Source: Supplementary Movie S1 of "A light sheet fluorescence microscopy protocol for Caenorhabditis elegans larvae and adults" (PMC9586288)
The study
The authors describe a way to mount post-embryonic C. elegans for light sheet time-lapse imaging. Anaesthetised (levamisole) worms are enclosed in a UV-cured, refractive-index-matched hydrogel (BIO-133) inside a plastic FEP tube.

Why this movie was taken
It is a test of the mount on a diSPIM light sheet microscope (40x, NA 0.8 water-dipping lenses). One L4 hermaphrodite carries endogenously tagged YFP::RAB-10 (reporter for Golgi and early endosome vesicles) and membrane-tethered myr-GFP expressed in the PVD and OLL neurons. PVD is a mechanosensory neuron with one axon and branched dendrites, numbered primary to quaternary outward. Both markers are excited at 488 nm and shown together in one grey channel, apparently with inverted contrast (dark = bright signal). Single panel; the paper calls the region midbody in one place and posterior in another. Stacks cover 23 µm in 1 µm steps, every 2 min; the printed clock runs 0 to 300 min. The scale bar length is not stated for the movie.

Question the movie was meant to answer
How well does the mounted animal hold its position and image quality over the recording, and what, if anything, do the PVD dendrites do in that time?

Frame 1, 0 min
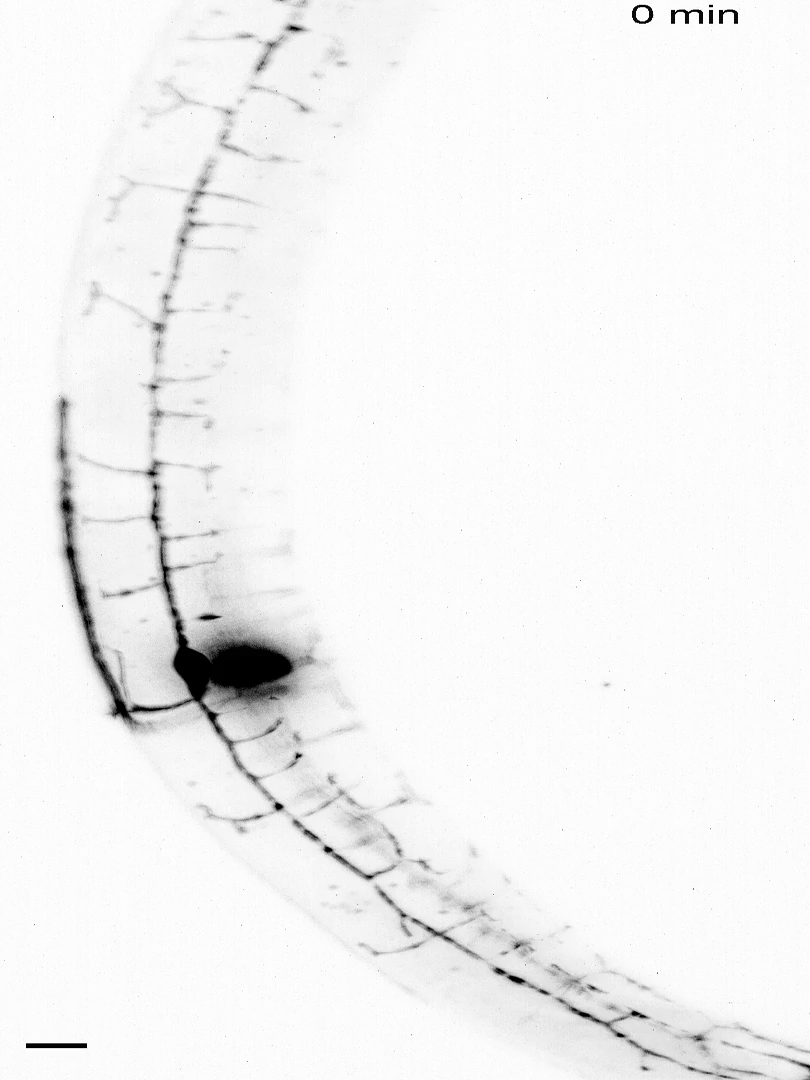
PVD is a mechanosensory neuron that spreads a branched arbor between the epidermis and body-wall muscle, while its single axon carries output to the ventral nerve cord. Here the soma sits on the flank and sends primary dendrites both ways along the body. The axon drops to the cord and turns to run along it, probably anteriorly, which would put the tail at the opposite end. The strong signal beside the soma is a second cell body, blurred as if deeper. No primary dendrite can be traced from it, so it may be PDE, an unbranched neuron that a PVD myr-GFP promoter also labels in other work (PMC4669152); the contralateral PVD is the alternative.

In other work, secondary branches grow toward the muscle edge, form T-shaped tertiaries during L3 to L4 and then add quaternaries, and RAB-10 trafficking supports this branching. This arbor looks only partly built: many secondaries end bluntly or in small forks, and continuous tertiaries are scarce, although the posterior part seems more elaborate. Dark beads along the primary dendrite could be RAB-10 vesicles or membrane varicosities, since both reporters share one channel.

Levamisole acts on muscle receptors to hold the worm paralysed, and the hydrogel confines it. The recording tests whether that keeps the animal still and, if so, whether dendrite tips extend, retract or branch over five hours. One frame cannot show growth, but the fine branches are sharp enough to follow.

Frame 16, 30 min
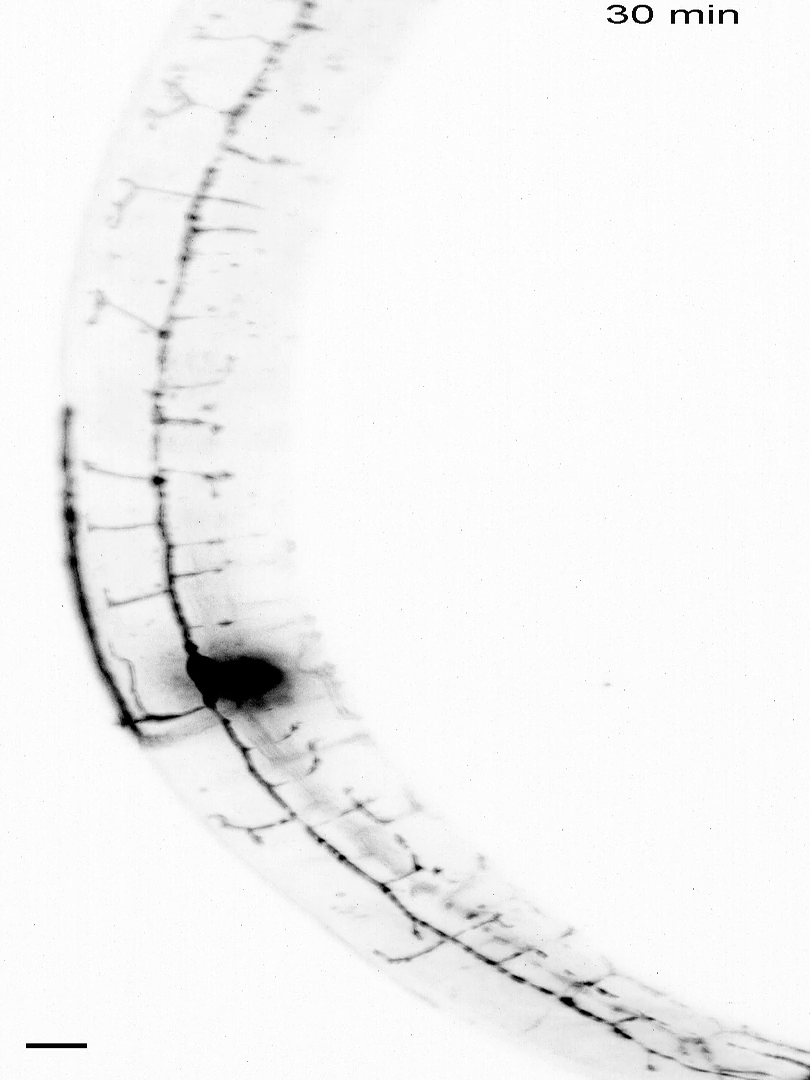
The worm stays paralysed, with no sign of a contraction, but its body slowly shifts in the mount. The PVD soma moves dorsally while the deeper cell body beside it moves slightly ventrally, until the two largely overlap. Opposite movement of two neighbouring cells suggests a small roll about the long axis and places the second cell deeper than PVD, but does not tell PDE from the contralateral PVD. The axon and primary dendrites shift gradually with the body, perhaps as tissue or gel relaxes.

The arbor keeps its plan: most secondaries hold their branch points and approximate lengths. A few dorsal tips behind the soma look more hooked or forked, and could be remodelling. The curved dorsal branch farther back loses most of its forward-reaching arc, and the spindle-shaped spot ahead of the soma fades. The arc may have retracted, but because the worm is rolling, either change could instead reflect altered depth or overlap. Net growth is not yet clear.

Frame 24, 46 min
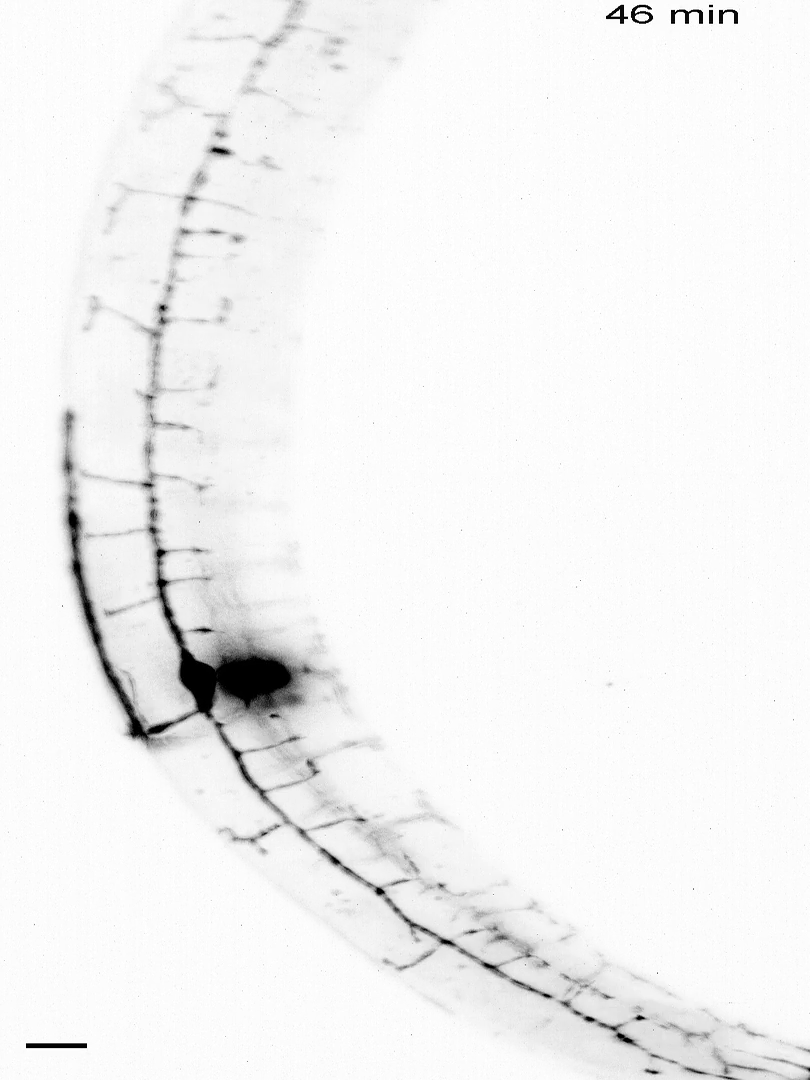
The worm begins to rock about its long axis, first dorsally and then ventrally. The PVD soma swings dorsally at 32 to 34 min, taking the primary dendrite about 15% farther from the cord axon, is back by 36 min, makes a smaller dorsal turn at 38 min and then holds still from 40 to 44 min. At 46 min it swings ventrally instead, bringing the dendrite about 13% nearer the cord, until it all but separates from the deeper cell body, while the axon's turn slips slightly tailward. Turns both ways from one resting pose suggest brief, weak muscle activity under incomplete paralysis, although no contraction is seen and strain released at the gel could contribute.

At 46 min several dorsal secondaries behind the soma show stems joining them to the primary dendrite, and more of the fine posterior arbor comes into view. Their appearance together with the roll suggests exposure by a new viewing angle rather than growth. The spindle-shaped spot ahead of the soma is lost at 34 min, distinct again by 36 min and stronger at 46 min, so its fading, and probably some of the apparent tip remodelling, reflected orientation or depth. Ventral secondaries keep their plan, and net growth or retraction is still undemonstrated.

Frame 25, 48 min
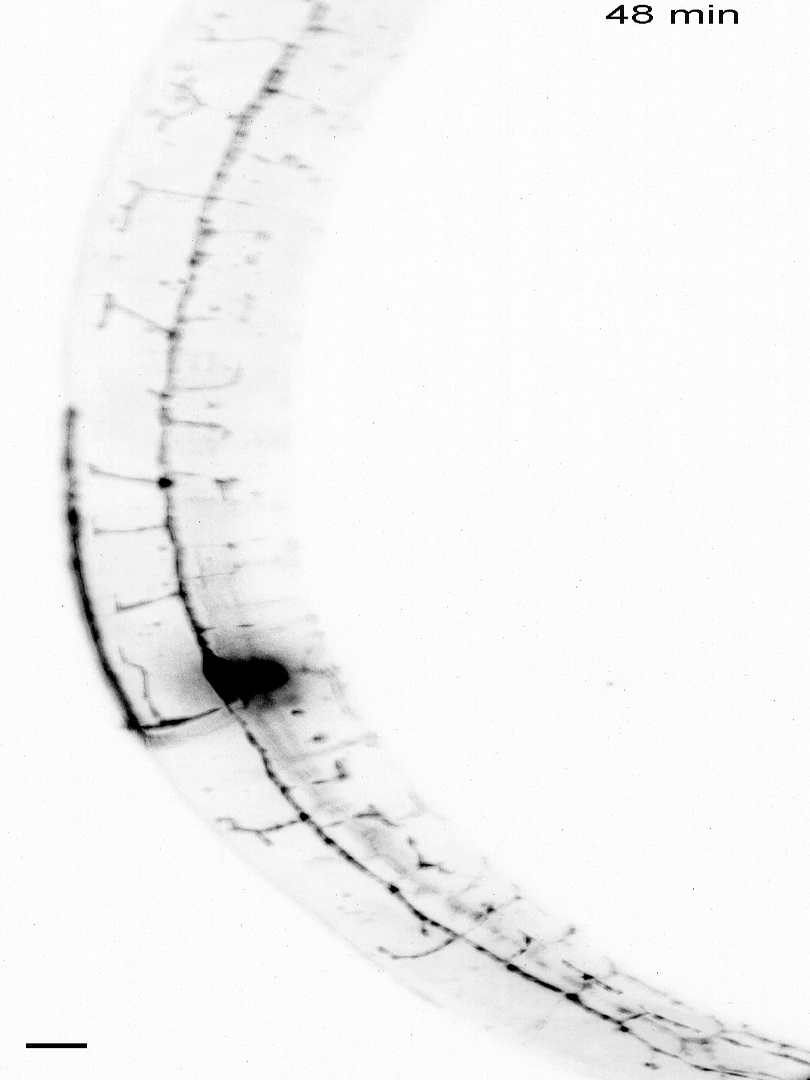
The worm rolls back within two minutes, slightly past the pose it held at 40 to 44 min. The PVD soma returns dorsally and again merges with the deeper cell body, while the axon shaft lengthens in view and the cord axon moves little. Because the turn passes the resting pose, elastic recoil of body and gel is probably not the whole cause; a second weak muscle twitch in the other direction fits better, although no contraction is seen directly.

The arbor changes with the rotation. Ventral secondaries keep their branch points and look slightly longer, and a fine process rising near the axon's turn opens away from the cord. Several dorsal secondaries lose their visible stems, leaving hooked or forked ends, and the spindle-shaped spot ahead of the soma fades again. Such rapid, coordinated changes are best explained by altered depth and viewing angle, so they demonstrate neither growth nor retraction.

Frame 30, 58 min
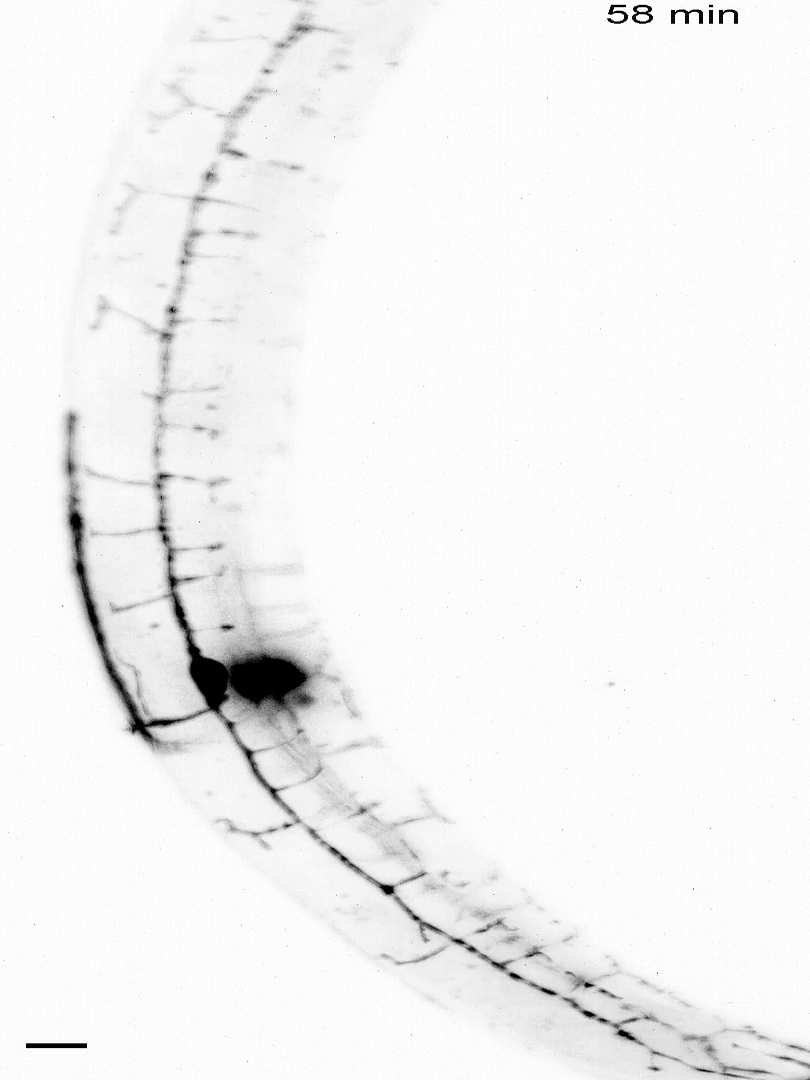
The worm keeps rocking about its long axis. The PVD soma swings ventrally by 50 min, back to the pose of 40 to 44 min, stays close to it until 56 min, then rolls outward within the last two minutes until only a thin contact joins it to the deeper cell body. The cord axon slides only slightly tailward. Repeated turns that start from and return to one pose suggest residual muscle activity acting against an elastic gel, although two-minute sampling would miss the contractions themselves.

Dorsal secondaries behind the soma regain continuous stems to the primary dendrite by 50 min, too quickly and too many together for growth, and keep them while the worm holds that pose. The dark swelling at a branch point well ahead of the soma loses prominence with the last roll, so it was probably partly overlapping membrane rather than a RAB-10 vesicle cluster. Ventral secondaries keep their branch points and approximate lengths, showing no convincing remodelling.

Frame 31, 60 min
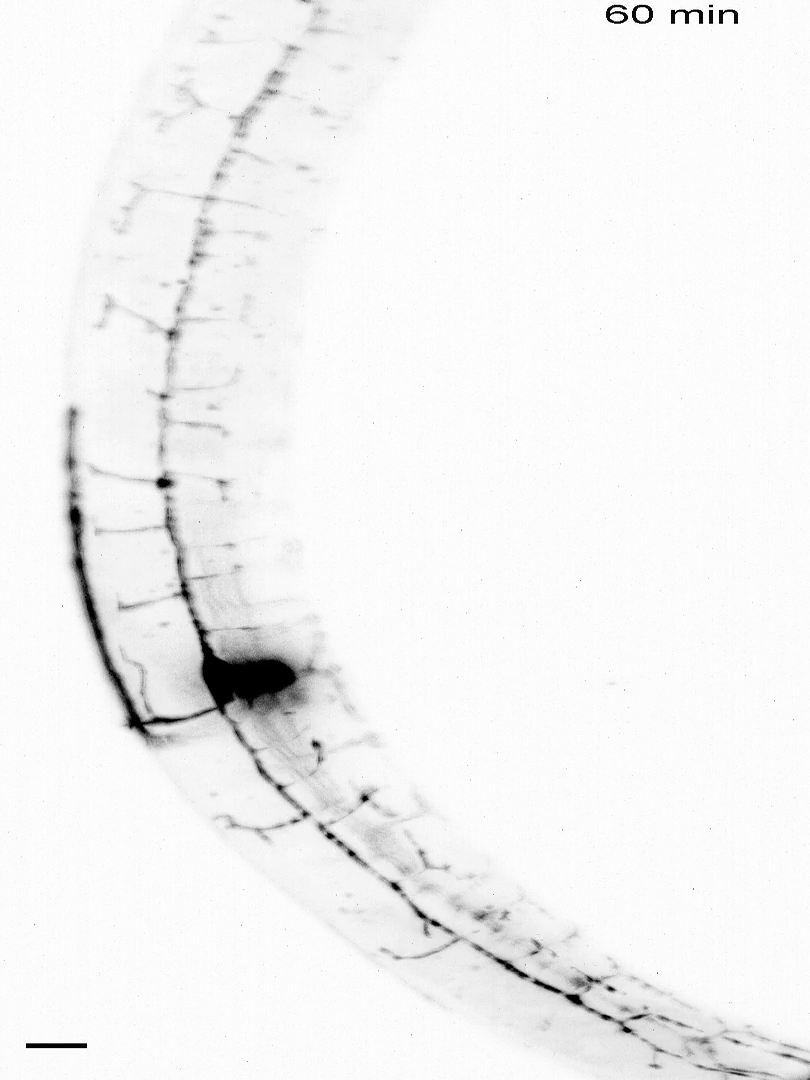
The worm rolls back within two minutes, ending the outward turn seen at 58 min. The PVD soma moves dorsally and the deeper cell body ventrally until they merge again, while the axon shaft lengthens in view and the cord axon stays nearly fixed. The turn goes past the resting pose of 50 to 56 min and close to that of 48 min, so elastic recoil alone does not explain it; alternating weak muscle activity is likelier, though no contraction is caught.

Dorsal secondaries just behind the soma lose most of their visible stems but keep dark, hooked or knobbed ends, while the ventral secondary there keeps its tip and looks longer as its base moves dorsally. The dark swelling at the branch point ahead of the soma returns, while one behind it weakens, so viewing angle and overlap explain both better than RAB-10 vesicle traffic. The primary dendrite farther ahead looks finely serrated, either because the worm moved while the stack was collected or because the dendrite crosses depth steeply there. No dendrite growth or retraction can be distinguished from this rotation.

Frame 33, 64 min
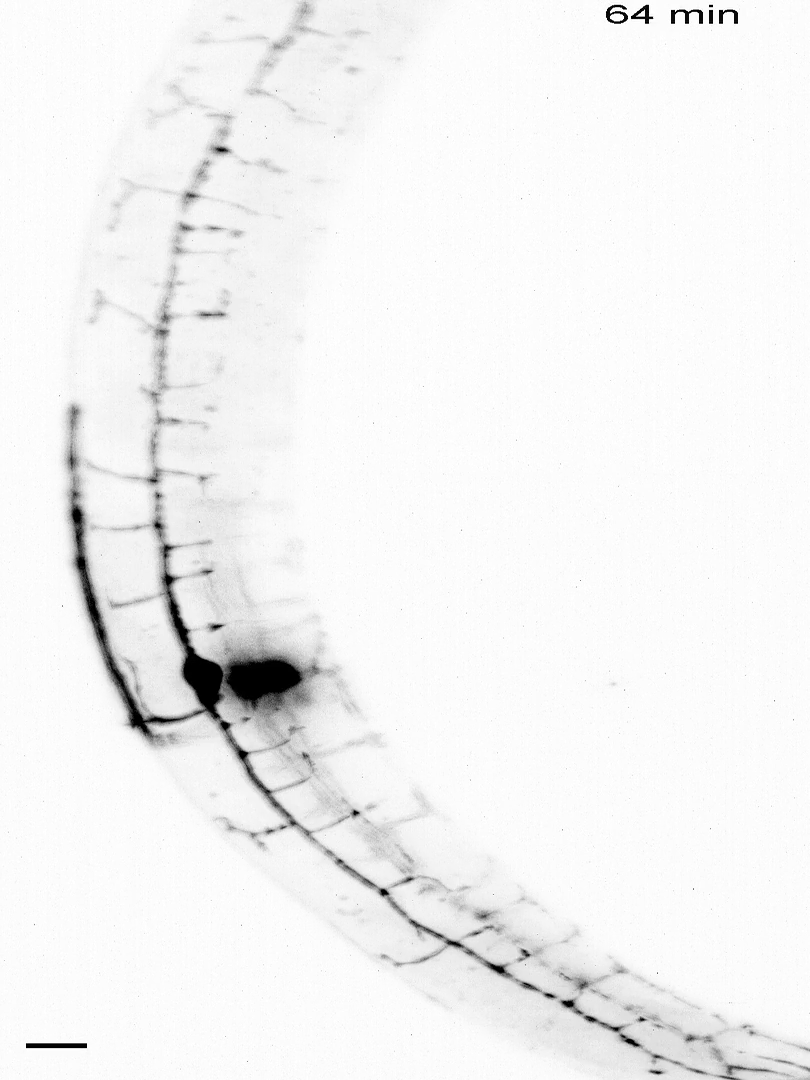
The worm rolls outward in two steps: by 62 min it is back in its resting pose, and by 64 min a larger turn carries the PVD soma ventrally beyond that pose and opens a gap from the deeper cell body. The cord axon stays nearly fixed while its shaft to the soma shortens in view. The first step could be elastic recoil, but the second needs a fresh push, most simply repeated weak muscle activity. The anterior primary dendrite now has an abrupt offset, most simply explained by the worm moving during the stack, not by a severed dendrite.

Behind the soma, the isolated hooks and knobs of 60 min rejoin the primary dendrite as continuous dorsal secondaries, so they were probably distal parts of intact branches curving through depth. The spindle-shaped spot ahead of the soma returns and appears to lie on a thin dorsal process, perhaps as a varicosity. Ventral secondaries keep their tips while their bases shift, so their apparent shortening is not retraction.

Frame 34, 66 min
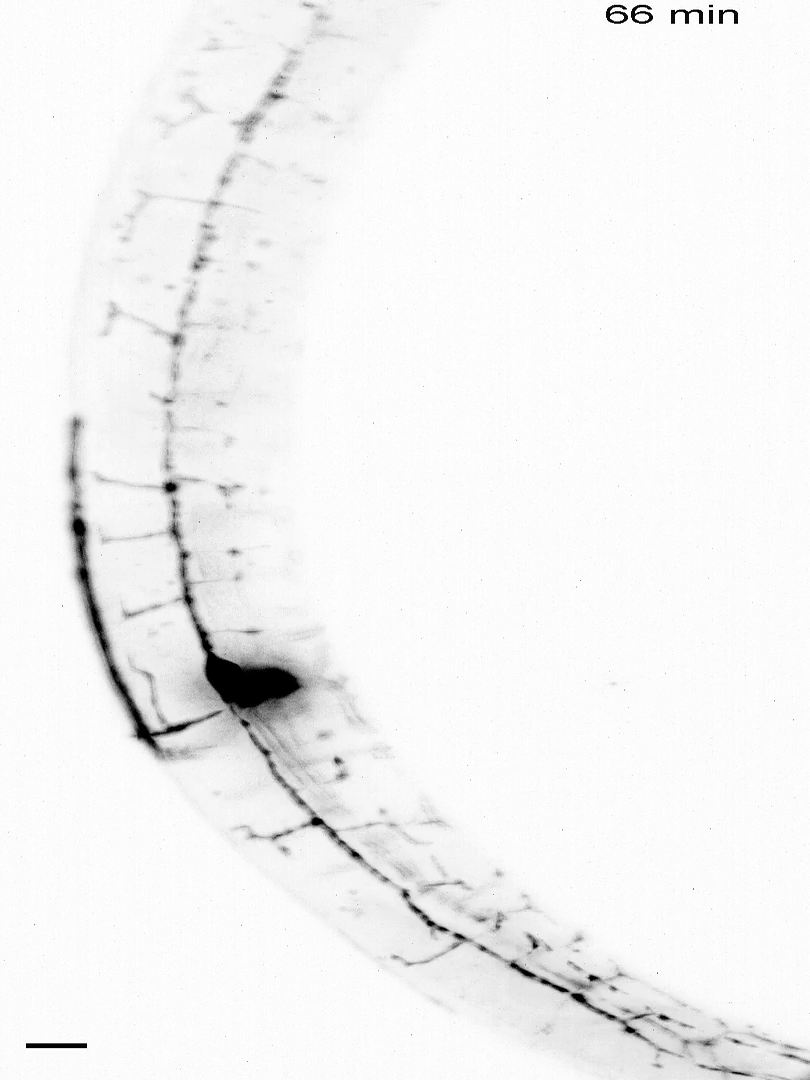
The worm rolls back within two minutes and past its resting pose of 62 min. The PVD soma swings dorsally and merges with the deeper cell body, the axon shaft looks longer, and the fine process near the axon's turn opens away from the cord. The axon's turn and the branch points ahead of the soma also shift tailward, by about a fifth of a scale-bar length at the turn, so a lengthwise slide accompanies the roll. Swinging from one side of rest to the other weakens my suggestion of slow gel yielding and goes beyond elastic recoil; alternating weak muscle activity fits better.

The anterior primary dendrite is again free of its abrupt offset, supporting movement during the stack rather than a break. Behind the soma, dorsal secondaries lose their stems but keep isolated knobs, as at 60 min. The swelling at the branch point ahead of the soma darkens again, and the spindle-shaped spot fades while shifting dorsally. These changes recur with the pose, so they probably reflect depth and overlap rather than RAB-10 traffic. Ventral secondaries keep their forks, with no convincing growth or retraction.

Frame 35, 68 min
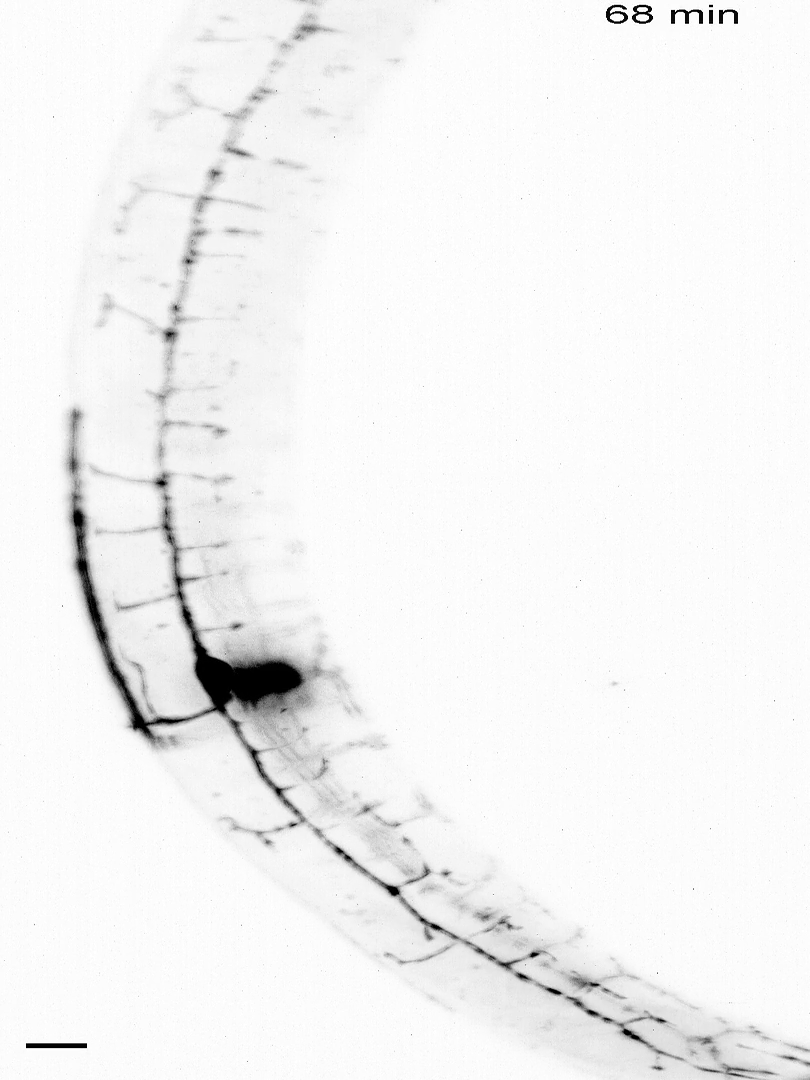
The worm returns to the resting pose it held at 62 min. The PVD soma swings ventrally and narrows to a waist where it meets the deeper cell body, without the clear gap of 64 min. The fine process near the axon's turn closes back toward the cord, and the axon's turn and the branch points ahead of the soma slide headward, undoing the lengthwise slip at 66 min. A return that stops at the earlier pose fits elastic recoil of body and gel after weak residual muscle activity.

The axon shaft, which stopped short of the soma at 66 min, now reaches it, so that gap was a matter of depth rather than a break. Dorsal secondaries on both sides of the soma regain stems, and the isolated knobs behind it give way to a hooked branch, probably the same one seen from another angle. The cord axon looks partly split into two strands, perhaps the PVD axon beside that of the second cell, or blur from movement. Ventral secondaries keep their forks, so no growth or retraction is evident.

